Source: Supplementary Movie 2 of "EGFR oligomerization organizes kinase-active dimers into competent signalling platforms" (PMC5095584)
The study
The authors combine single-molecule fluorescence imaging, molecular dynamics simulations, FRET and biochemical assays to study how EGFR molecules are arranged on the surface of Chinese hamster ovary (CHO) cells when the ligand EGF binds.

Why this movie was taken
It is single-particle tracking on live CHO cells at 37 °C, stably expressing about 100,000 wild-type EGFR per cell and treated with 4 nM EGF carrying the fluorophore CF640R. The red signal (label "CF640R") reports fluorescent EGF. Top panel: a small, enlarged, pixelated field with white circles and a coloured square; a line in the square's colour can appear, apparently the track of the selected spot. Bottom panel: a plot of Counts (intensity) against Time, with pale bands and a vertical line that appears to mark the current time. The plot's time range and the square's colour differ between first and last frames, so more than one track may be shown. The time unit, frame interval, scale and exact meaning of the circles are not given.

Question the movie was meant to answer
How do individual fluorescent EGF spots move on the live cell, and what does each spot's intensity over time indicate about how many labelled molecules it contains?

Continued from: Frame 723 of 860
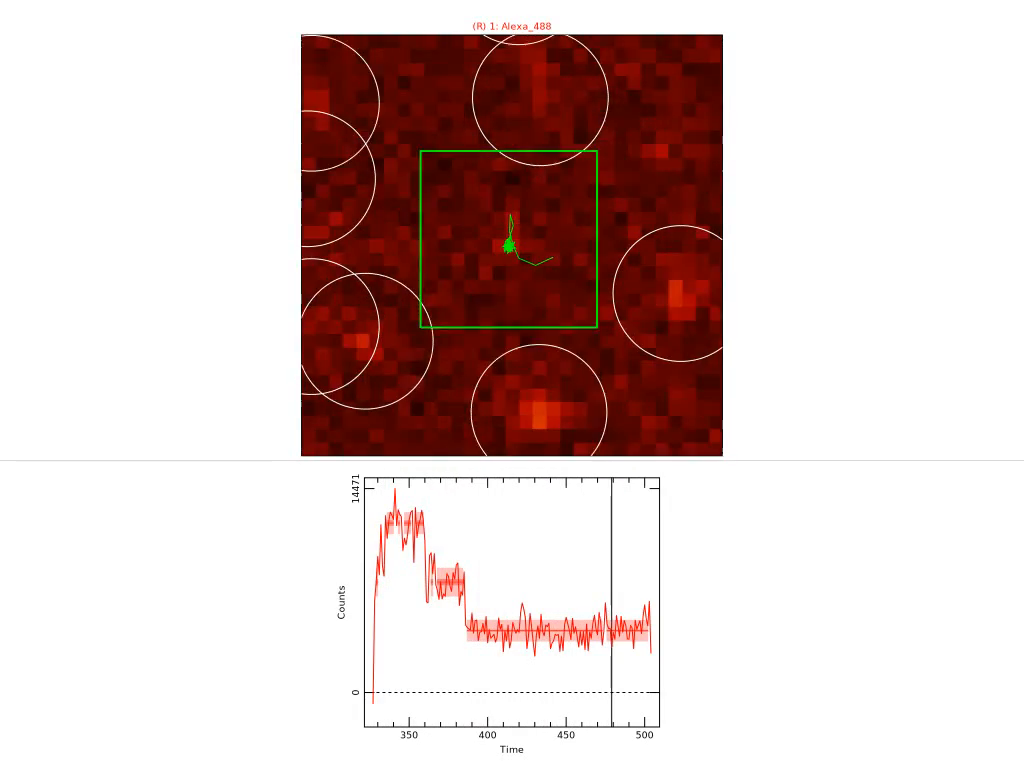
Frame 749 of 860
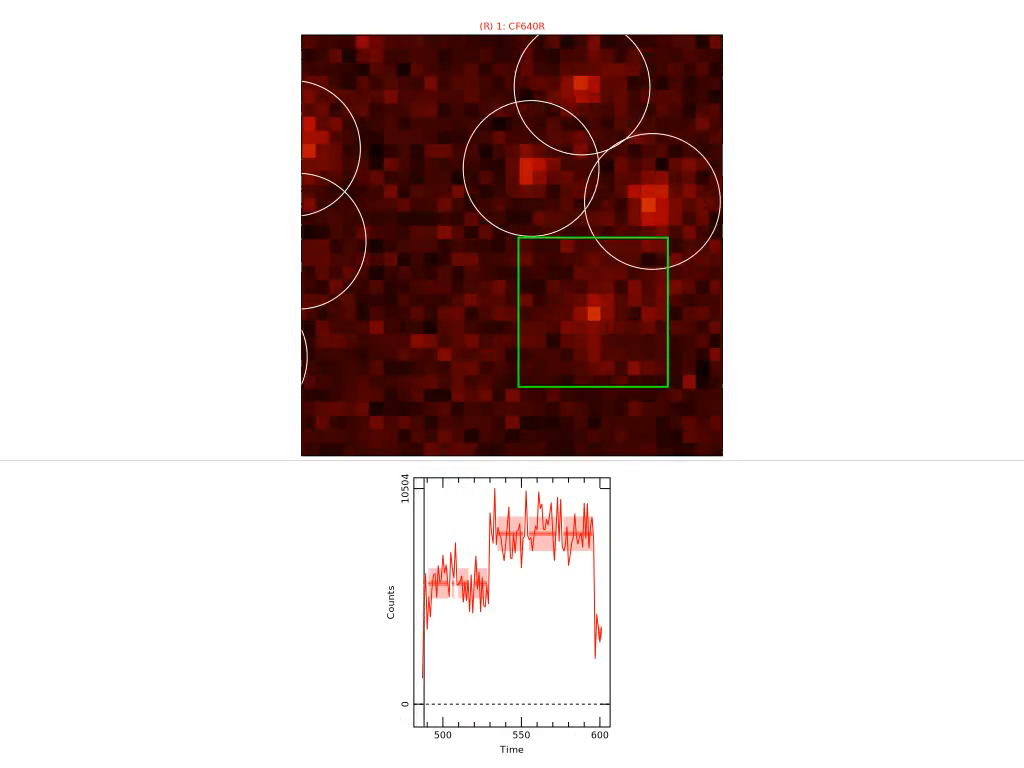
The fifth EGF–receptor complex remains trapped almost to the end of its record, with its remaining labelled EGF intact. Counts stay near 4,400 and the knot stays about a pixel across to time 501, extending confinement to roughly 165 time units. One brief sideways spur returns at once, as expected from localisation error on a dim spot. Neighbours come and go around it without a lasting gain, so even repeated encounters need not produce association. The trace stops near 504 without a clear fall to background, so its end does not show bleaching or internalisation.

The movie then turns to a sixth complex, labelled CF640R, at time 488 with no track yet. Its nearest circled neighbour is about ten pixels away. Its trace, still to be played, holds near 5,900, rises near 530 to 8,300, then falls sharply near 596 to 3,000–4,000. This roughly fits two, three and one units: one labelled EGF may join, then two units may leave together, since simultaneous bleaching is less likely.

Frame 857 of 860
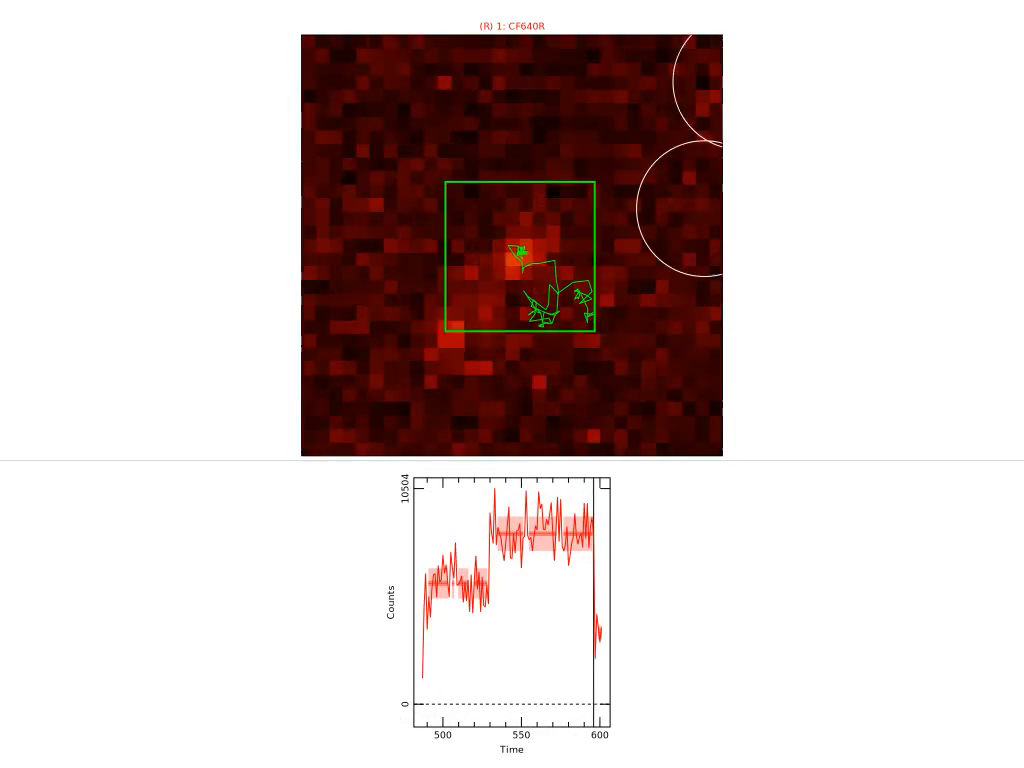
The sixth EGF–receptor complex gains signal while roaming, then becomes trapped. Its track shows two loose patches about three or four camera pixels apart. Counts rise within about a time unit near 530, from about 5,900 to 8,300. A dim neighbour had drifted in to within seven to nine pixels, but it is still a separate spot at 532, after the rise, and is lost only by 534. It is therefore not the added part, and no other arriving spot is resolved, so EGF binding from solution, a fast undetected partner or a dye recovering from a dark state could explain the gain.

The brighter complex stays mobile, moving about five pixels by 560, then holds within less than a pixel until 596. Its brightness barely changes between the loose patch and this tight knot, so better localisation alone does not explain the confinement, and gaining signal did not immediately stop it.

While it is trapped, an uncircled complex repeatedly appears three to five pixels away between 580 and 588, then is gone by 590. Counts show no lasting step, so even this close encounter produces no detectable association. At 596 another uncircled spot appears about seven pixels away on the other side, while the selected complex is still near full brightness. This spot adds to the trapped signal instead of replacing it, so it looks like a second passing complex, not a departed part.

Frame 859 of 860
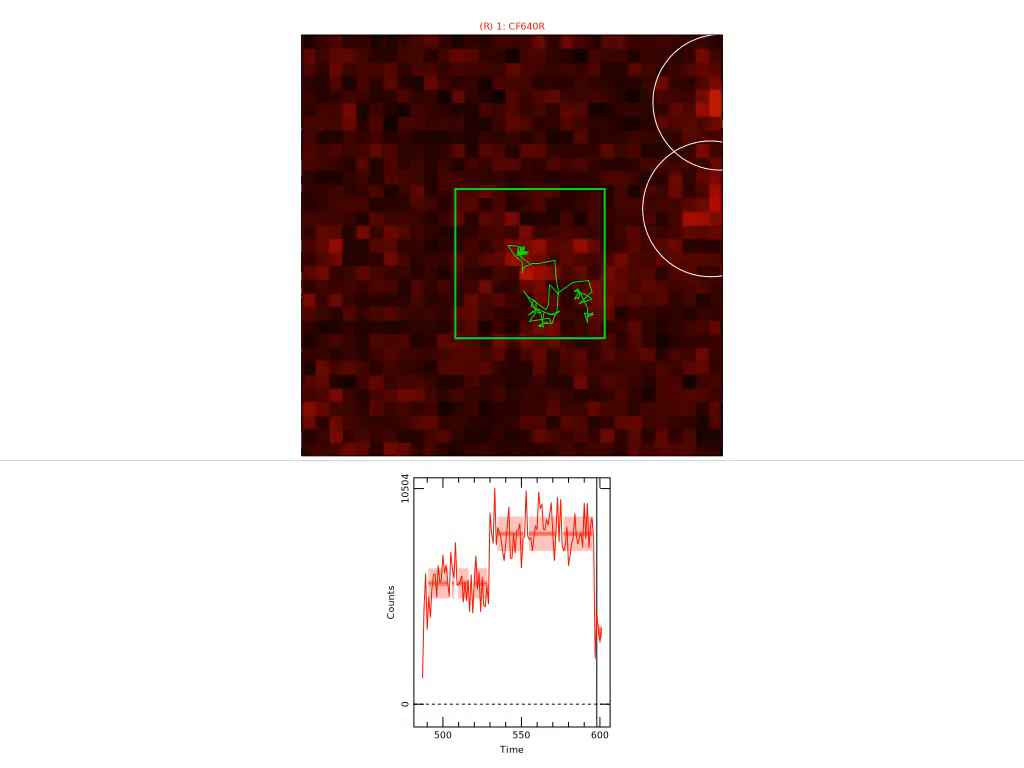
The sixth EGF–receptor complex now loses most of its signal abruptly but survives in a reduced form, probably as one labelled unit. Counts drop from about 8,300 at time 596 to about 2,200 a unit later and rebound to about 4,000 by 598, well above zero. A dim, diffuse spot remains within a pixel or two of the tight knot. The track shifts only about a pixel, too little on so faint a spot to show that losing labelled EGF freed it from the trap.

Losing roughly two units in one or two time units fits their leaving together better than independent bleaching, which would usually come in separate steps. No departing partner is seen, however. The uncircled spot present just before the loss has already vanished, and no similar spot appears beyond it, so it probably passed by, bleached or left focus. The neighbours now brighter on the opposite side were already circled, making them unlikely to be the lost part. The record ends near 601 with signal still present, so its end does not show internalisation or complete bleaching.

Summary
EGF binding extends EGFR, which from other work favours paired receptors with active kinases and possibly larger assemblies. The movie follows six EGF-bearing complexes, presumably receptor-bound, in turn; times are plot units. The first stayed in a small patch from 387 to about 476, wandered, doubled its signal near 507, reached about three units near 530 while it travelled, then dropped. The second lost signal in steps by 451, then alternated between confinement and a brief excursion, holding one level to 586. The third began as a bright mover that dimmed, became trapped or gave way to a trapped receptor, gained signal near 475 in place, lost some near 520 and most of the rest near 535. The fourth jumped near 544 on its knot and moved off about ten units later. The fifth appeared suddenly and stayed trapped from about 335 to 501, through losses near 360 and 386. The sixth roamed, gained signal near 530, became trapped after 560 and collapsed just after 596 to a weaker remnant. Labelled complexes therefore combine changing mobility with stepwise changes in signal.

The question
Partly answered. EGF spots alternate between local confinement and faster excursions, as reported for EGFR tracked in other work (PMC4648588), and neither state maps simply onto intensity: the first, fourth and sixth complexes moved while bright (frames 217, 541, 857), whereas the third and fifth stayed trapped through signal changes (433, 723). Steps are clear: frame 1's trace roughly doubles, frame 315's falls through about three, two and one units, and frame 723's does likewise. This fits roughly one to three labelled units per spot, with more possible in the third. Absolute number stays uncertain because unit brightness varies between tracks, some are labelled Alexa_488, dyes bleach, and unlabelled receptors are invisible. The dim phases of the first and fourth tracks are mostly filled in between detections, so their motion there is poorly known. In the companion movie, receptors labelled with Affibody and not stimulated with EGF also show rises and falls in signal, so such steps are not by themselves a response to EGF. Six selected tracks cannot give population frequencies.

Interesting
First, signal gain was followed by different motion: the third complex stayed trapped, while the fourth brightened in its knot and then moved off. Partner mobility or local membrane may decide the outcome. Confidence is low, with one case each and tracker switching possible. Two-colour EGF tracking with FRET would test physical association.

Second, the fifth complex stayed within about a pixel for roughly 165 time units despite two losses (frames 615, 723, 749). Its trap may not depend on the number of labelled ligands. I am confident of the confinement, less of its cause. In other cells EGF-bound receptors are more confined than receptors overall, partly through clathrin (PMC10170156). Co-imaging clathrin and actin, then perturbing each, would separate coated structures, where immobility may precede uptake, from cortical corrals.

Third, close approach did not ensure association. An unselected complex came within three to five pixels of the trapped sixth complex between 580 and 588 and was gone by 590, without a lasting step in counts (frame 857). Confidence is moderate, because the two spots were resolved. It warns that coincidence in one colour does not show binding.

